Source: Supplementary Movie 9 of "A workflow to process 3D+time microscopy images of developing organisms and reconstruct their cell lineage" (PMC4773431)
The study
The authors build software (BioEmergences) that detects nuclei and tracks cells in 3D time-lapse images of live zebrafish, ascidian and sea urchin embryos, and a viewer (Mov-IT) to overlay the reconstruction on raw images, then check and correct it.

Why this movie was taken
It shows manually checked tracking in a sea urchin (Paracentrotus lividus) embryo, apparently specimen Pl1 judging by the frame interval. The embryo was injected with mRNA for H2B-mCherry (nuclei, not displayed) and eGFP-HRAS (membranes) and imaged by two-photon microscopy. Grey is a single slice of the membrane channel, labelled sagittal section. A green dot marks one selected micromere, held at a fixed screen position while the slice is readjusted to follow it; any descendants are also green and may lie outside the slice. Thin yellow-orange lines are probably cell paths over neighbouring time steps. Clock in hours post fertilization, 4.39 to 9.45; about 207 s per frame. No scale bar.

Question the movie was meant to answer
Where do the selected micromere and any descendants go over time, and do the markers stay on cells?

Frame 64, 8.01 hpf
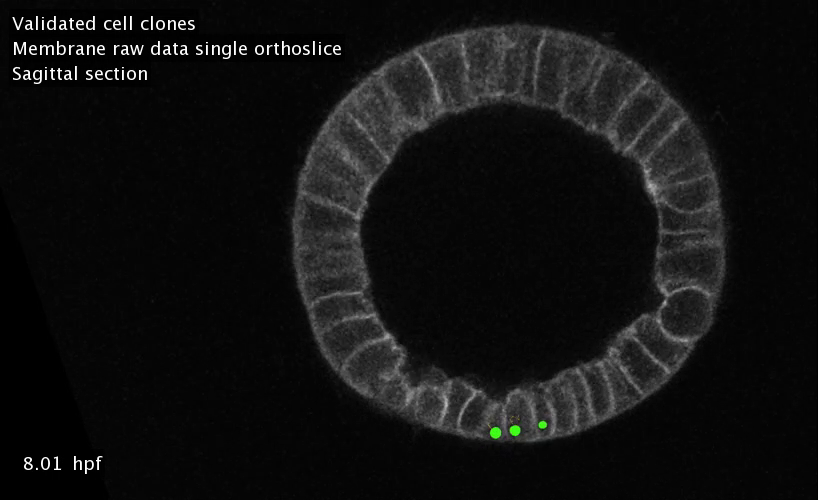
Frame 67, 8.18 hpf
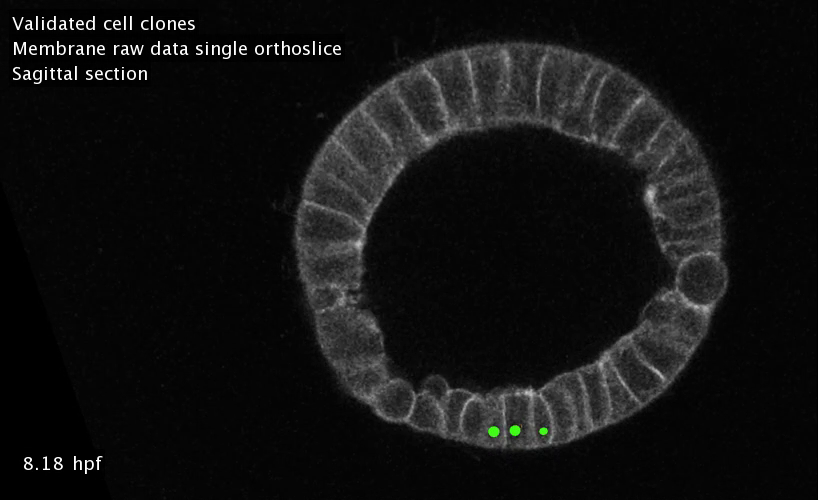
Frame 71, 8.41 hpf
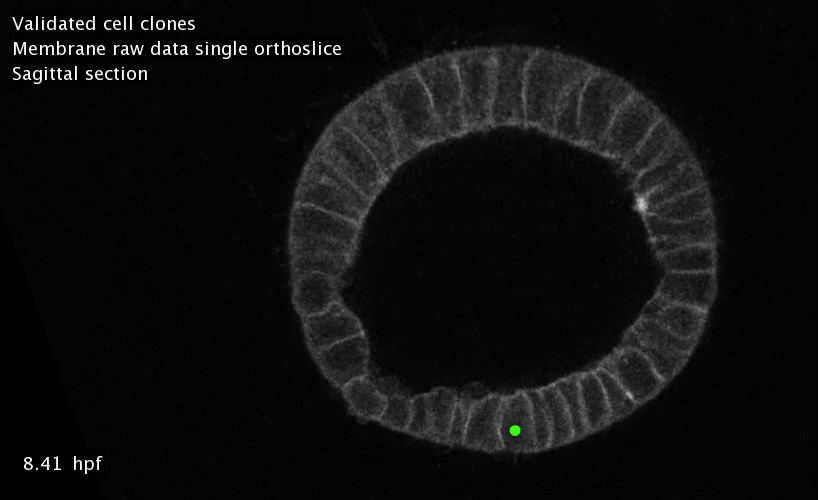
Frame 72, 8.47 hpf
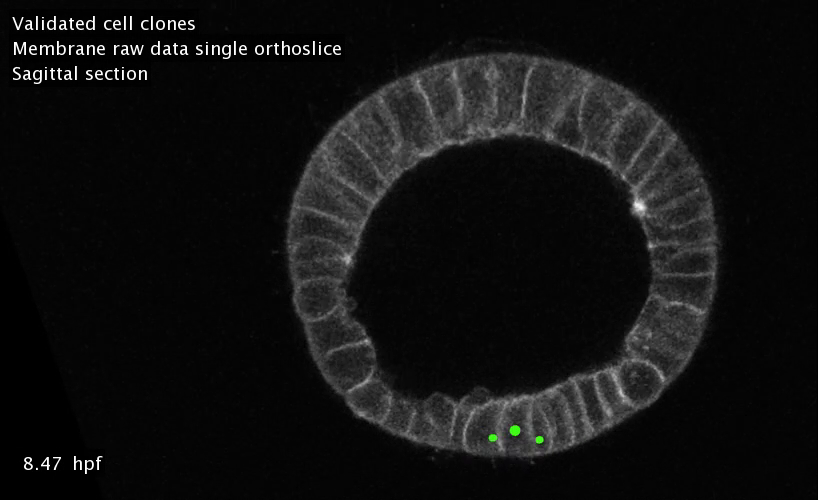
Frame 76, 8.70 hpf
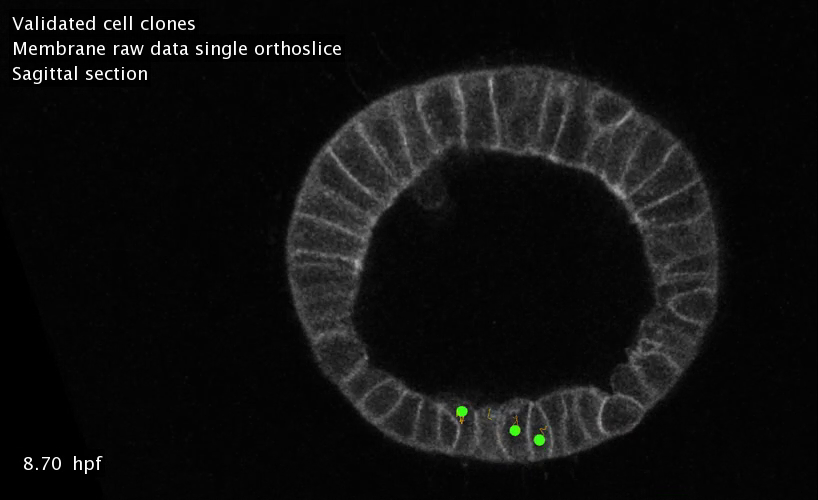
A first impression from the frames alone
The last mitotic round may start in a subequatorial belt and spread toward both poles, not from the vegetal pole. Seen: on one flank a subequatorial cell is round at about 7.95-8.01 hpf, and its animal-side neighbour is spherical at 8.13-8.24. Cells nearer the vegetal wall round up only later (8.41-8.59), and others sit closer still at 8.70-8.82. Animal cells round mainly from about 8.8 onward. The clone in the vegetal plate gains a marker only at 9.10, and the tracked cell heads apically at 9.45. On the opposite flank the order is mixed: small round cells near the vegetal wall at 8.13-8.24, a subequatorial one at 8.41-8.47, then a lower cell at 8.76-8.93. This revises the simple vegetal-first reading in my notes. Inference: an early-cycling vegetal-flank or equatorial territory, probably macromere-derived, lies between two later ones. Lineage-specific cycle lengths without a travelling wave could give the same pattern, and the moving slice could mix different cells.

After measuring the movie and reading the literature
Last divisions start among cells below the equator
In this one sea urchin embryo the last filmed round of cell division starts mainly below the equator, in descendants of the macromeres and unevenly around the embryo, and it does not spread in an orderly way towards both poles.

As a sea urchin blastula forms, its cells stop dividing in step. The first reader saw the last filmed round apparently begin in a belt below the equator and spread to both poles. The sightings are real; the spread is not supported.

Two things limit the answer. The decisive test, every division plotted by position and founder, cannot be run from rendered movies. And all usable movies show one embryo.

With the wall straightened, single cells can be followed as they round and cleave. On the right flank, cells at 114 and then 100 degrees from the animal pole round at about 8.0-8.2 hpf, and cells nearer the vegetal plate follow at 8.5-8.9. Animal cells round from about 8.6. But the left flank begins near the vegetal plate and tends to move equatorward. Vegetalness against time gives rho +0.60 on the right, -0.83 on the left and 0.06 over all 11 cells. That is not an orderly two-way spread.

Where the round starts is better supported. Movie 13 colours cells by founder. At 8.41 hpf, 10 of 74 visible macromere-derived dots carry a trajectory line against 0 of 108 mesomere dots, and 8.36-8.53 agrees. At 8.19 the difference is not significant (6/67 against 3/100). Mesomere lines stay rare later even though the slice shows rounded animal cells, so this measure misses some divisions. Raw chromatin in Movie 3 puts 41 of 47 detections in the equatorial-subequatorial band at 8.24-8.70, with cells repeated across frames.

A later vegetal pole is not shown: green markers come and go with the slice, and 4 of 18 micromere dots have lines at 8.36.

The start may also be uneven around the axis. Movie 3 gives 42 left and 5 right, then the reverse later; its detector was balanced in the body of the earlier round (55 against 51). Yet lineage-dot counts are clearly one-sided in only 1 of 5 frames, and the main slice has early cells on both flanks. I treat this as a lead.

The cause is untested. Lineage-specific cycle length plus growing variability would suffice. The source paper plots the round only as whole-embryo cell number and cycle length. PMC5133568, from the same group, measures mitosis times by cell type in five embryos and argues no mitotic gradient is needed. So the main result is close to known. Plotting the validated lineages of Pl1, Pl2 and that cohort by angle around the axis, with imaging direction marked, would settle the rest.

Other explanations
1. Wave from a subequatorial ring to both poles. For: right-flank order after the first pair. Against: opposite order on the left, pooled rho 0.06 (n=11). 0.07.
2. Slice shifts mixing cells. For: the plane follows the clone. Against: single cells followed 3-5 frames to cleavage and 3D movies agree. May alter fine order. 0.05 as main cause.
3. Vegetal-to-animal gradient, possibly tilted. For: left flank order, animal cells late, some micromere activity at 8.36. Against: right flank order. 0.1.
4. Chance scatter only, no lineage bias. Against: macromere against mesomere counts. 0.03.
For unevenness around the axis, imaging exposure, mRNA mosaicism and chance cannot be excluded. The laser setup page does not give the illumination direction relative to this view.
The evidence for a later vegetal pole is weak: green markers vanish off-slice (one dot in frames 51-60), so a marker appearing at 9.10 need not be a division.

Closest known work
PMC5133568 (opened): same group and species, five digital embryos, mitosis times by cell type (Mes, Mac, LMic, SMic) and generation. It says desynchronising cycles explain the spread and there seems no need for a "mitotic gradient". Same: scattered late rounds, lineage-group timing, no wave needed. Left as new: at most the uneven timing around the axis and the visible Veg1/Veg2 detail; passages read do not describe either. Its figures and supplement were not seen, so they could already show macromere-before-mesomere timing.
It cites Parisi 1978 and Duncan and Whiteley; neither was opened, leads only.
PMC9521734 (opened by keyword): live-imaging methods review; no such pattern in the passages returned.
PMC11239237 and PMC4273433 (not opened): early dorsal-ventral asymmetry in P. lividus; no division timing in the abstract openings.

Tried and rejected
Ring detector: first run returned nothing; the second gave many false hits in narrow vegetal cells. Movie 13 dot areas by colour suffer from overlap and from display changes at frames 87-89. Movie 6 lines too faint. A first lineage-count script failed on a syntax error and was rerun. Line area overstated one-sidedness because it weights long lines; the count test weakened it, and I lowered that claim. Movie 3 left bias also appears at the tail of the earlier round (7.61-7.67: 8 against 3 in the band). Movie 3 display gain flickers, so its counts are compared only by side and height. Green-marker number was rejected as a division count.

